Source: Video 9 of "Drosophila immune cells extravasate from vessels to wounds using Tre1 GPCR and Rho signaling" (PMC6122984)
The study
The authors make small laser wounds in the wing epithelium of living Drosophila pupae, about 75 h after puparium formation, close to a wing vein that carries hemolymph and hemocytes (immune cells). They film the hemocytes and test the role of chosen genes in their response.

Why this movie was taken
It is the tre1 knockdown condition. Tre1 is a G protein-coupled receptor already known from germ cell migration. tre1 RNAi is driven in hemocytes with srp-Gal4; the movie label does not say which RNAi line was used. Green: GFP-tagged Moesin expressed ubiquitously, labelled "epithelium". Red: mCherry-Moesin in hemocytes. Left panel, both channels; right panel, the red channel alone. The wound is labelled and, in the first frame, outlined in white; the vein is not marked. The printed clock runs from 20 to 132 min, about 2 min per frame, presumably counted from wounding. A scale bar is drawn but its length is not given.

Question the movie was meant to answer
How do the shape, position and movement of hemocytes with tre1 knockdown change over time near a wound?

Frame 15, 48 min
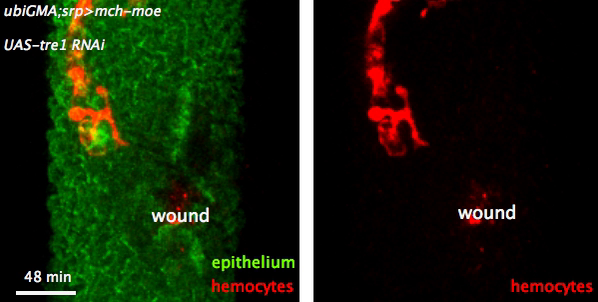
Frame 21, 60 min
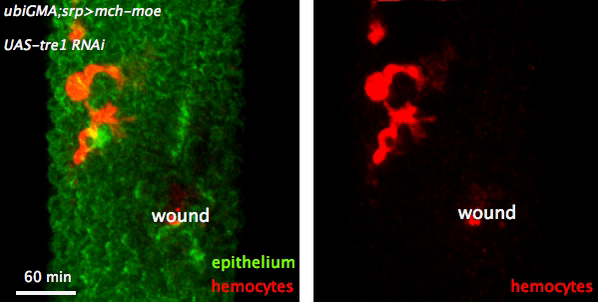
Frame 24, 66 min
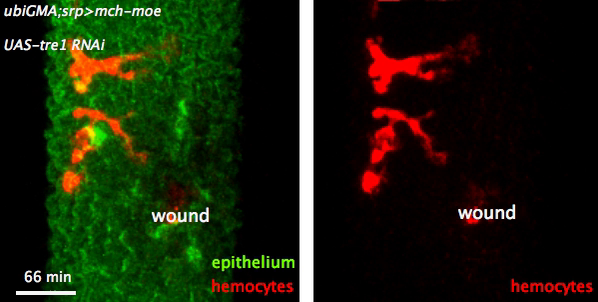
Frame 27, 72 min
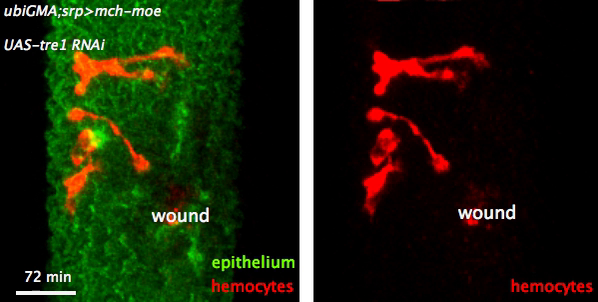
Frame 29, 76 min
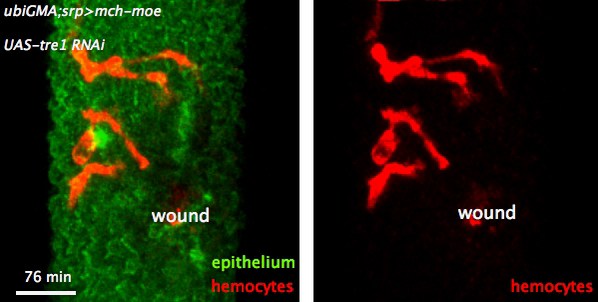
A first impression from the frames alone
The rear holds at the file while the front works, then empties outward within about one frame interval. The first hemocyte keeps a rounded end at the file through 74 min and has emptied it into the shaft by 76 min. The lowest hemocyte keeps a rear lobe through 90 min and has emptied it by 92 min. The tip barely advances during the first of these transfers, so body movement is not coupled to front crawling. Two cells showing a long hold and then a sudden release suggest a threshold: a nucleus caught in the vein wall, or adhesions that give way under rear actomyosin tension. Tre1 has been linked to rear Rho1 activity and tail release in a later study (PMC13694715), so weakened rear contraction is a specific candidate. This movie has no control and cannot assign the cause.

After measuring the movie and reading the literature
Immune cells' rear ends empty fast, then refill
Immune cells leaving a fly wing vein can move their rear bulge outward within about two minutes, but the one normal cell we could measure did the same, and in both tre1-knockdown cells the bulge later came back, so the move was not a final release.

A hemocyte leaving a wing vein stretches: its front crawls toward the wound while a rounded rear stays in the vein. The first reader saw, in two tre1-knockdown cells, the rear hold and then empty outward within about one frame, and proposed a threshold release, perhaps altered by weak Rho1.

Limits first. There is one tre1 movie, one measurable control cell, and no nuclear, wall, adhesion or Rho1 marker. Cause and genotype effect cannot be tested here.

The drops are real in 2 of 2 named cells. The first cell's rear falls from 265 to 121 pixels between 74 and 76 min as its shaft grows from 115 to 315 and its tip does not advance. The lowest cell's falls from 262 to 37 between 90 and 92 min. Drift is negligible and four thresholds agree. Wider boxes give smaller drops, 35% and 56%.

The account around them is incomplete. The first cell did not hold its lobe until 74 min: it dropped at 58-60 min, refilled, dropped at 76 min, refilled by 82 min and was gone at 86 min. The lowest cell's tail broke in projection at about 98 min, leaving a remnant at the vein; a process reached it again by 112 min and the lobe regrew by 126 min. Overlapping cells make identity uncertain in some of these frames.

The control argues against a tre1-specific event. In Video 6 a hemocyte keeps its rear in the vein for about 26 min. Then, in one 2-min interval, the part lying along the vein goes from 321 to 0 pixels, the shaft base grows from 273 to 678, and the front moves 2 pixels. In a wide box the drop is 32%. This cell's rear also shrank and regrew once before exit, so refilling is not specific to the knockdown either. What differs is the end: 1 of 1 control cell stayed out, while in 2 of 2 knockdown cells the lobe returned.

The source paper shows what appears to be this event in Figs. 4D and S3F and reports retained tails with slower, rarer exit. I did not find lobe emptying or refilling described. The nearest paper, PMC13694715, reports reduced active Rho1 in Tre1-deficient hemocyte tails, and repetitive probing and retraction in mouse neutrophils lacking GPR84.

I conclude that hold and fast transfer are probably part of ordinary exit, and that the known defect is failure to finish. Repeated refilling is a small addition. Counting refills per cell in both genotypes with nuclear and active-Rho1 markers would test it.

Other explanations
1. One-way threshold release (nucleus caught, or adhesions giving way). For: each drop is fast. Against: refills in 2 of 2 tre1 cells. Untested: no marker. About 15% as the whole explanation; a nuclear share in each passage stays open.
2. tre1-specific weak rear Rho1. For: PMC13694715 shows fewer and smaller active-Rho1 flashes without Tre1, which could explain failed final detachment (about 50% for that part). Against: the control empties the same way, and activated Rho1 also causes retained tails in the source paper. Under 10% for the sudden emptying.
3. Overlap or cells leaving the imaged volume. Serious at f13-22, f34 and f38-43. Against for the two named drops: shaft or front gains area in the same interval. About 10%.
4. Flow pushing contents: untested, about 5%.
5. Drift, splice or threshold: excluded for the drops.

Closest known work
Nearest: PMC13694715 (opened, passages). Same: Tre1-deficient hemocytes keep tails attached to the vein; active Rho1 in control tails precedes retraction; Gpr84-null mouse neutrophils show more repetitive probing and retracting of the cell body, aborted passages and more fragments. Differs: oscillation was scored in mouse neutrophils at the pericyte layer by leading-edge protrusion and retraction. Left as new: repeated rear-lobe emptying and refilling, and a tail that appears to break and rejoin, in fly hemocytes.
PMC6122984 (opened): this movie, retained tails and slow exit, no lobe dynamics found.
PMC10431918 (opened, passages): mouse neutrophil uropods stay trapped while the front advances, then detach; no refill in the passages read.
PMC3808352 (abstract only): Filamin-A, RhoA and failed uropod retraction.

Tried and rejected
Continuous first-cell hold to 74 min: rejected. tre1-specific sudden emptying: rejected by 1 of 1 control cell. tre1-specific refilling: not supported, the control regrew once before exit. Wide boxes shrink the drops. An earlier control front readout was capped by the box edge or the asterisk, replaced in a check. Upper tre1 cell: one drop at f10-11, but other cells pass through its box, so not used. Videos 7 and 8: rendered surfaces, not measured. Connected components missed the remnant in some frames because cells touch.

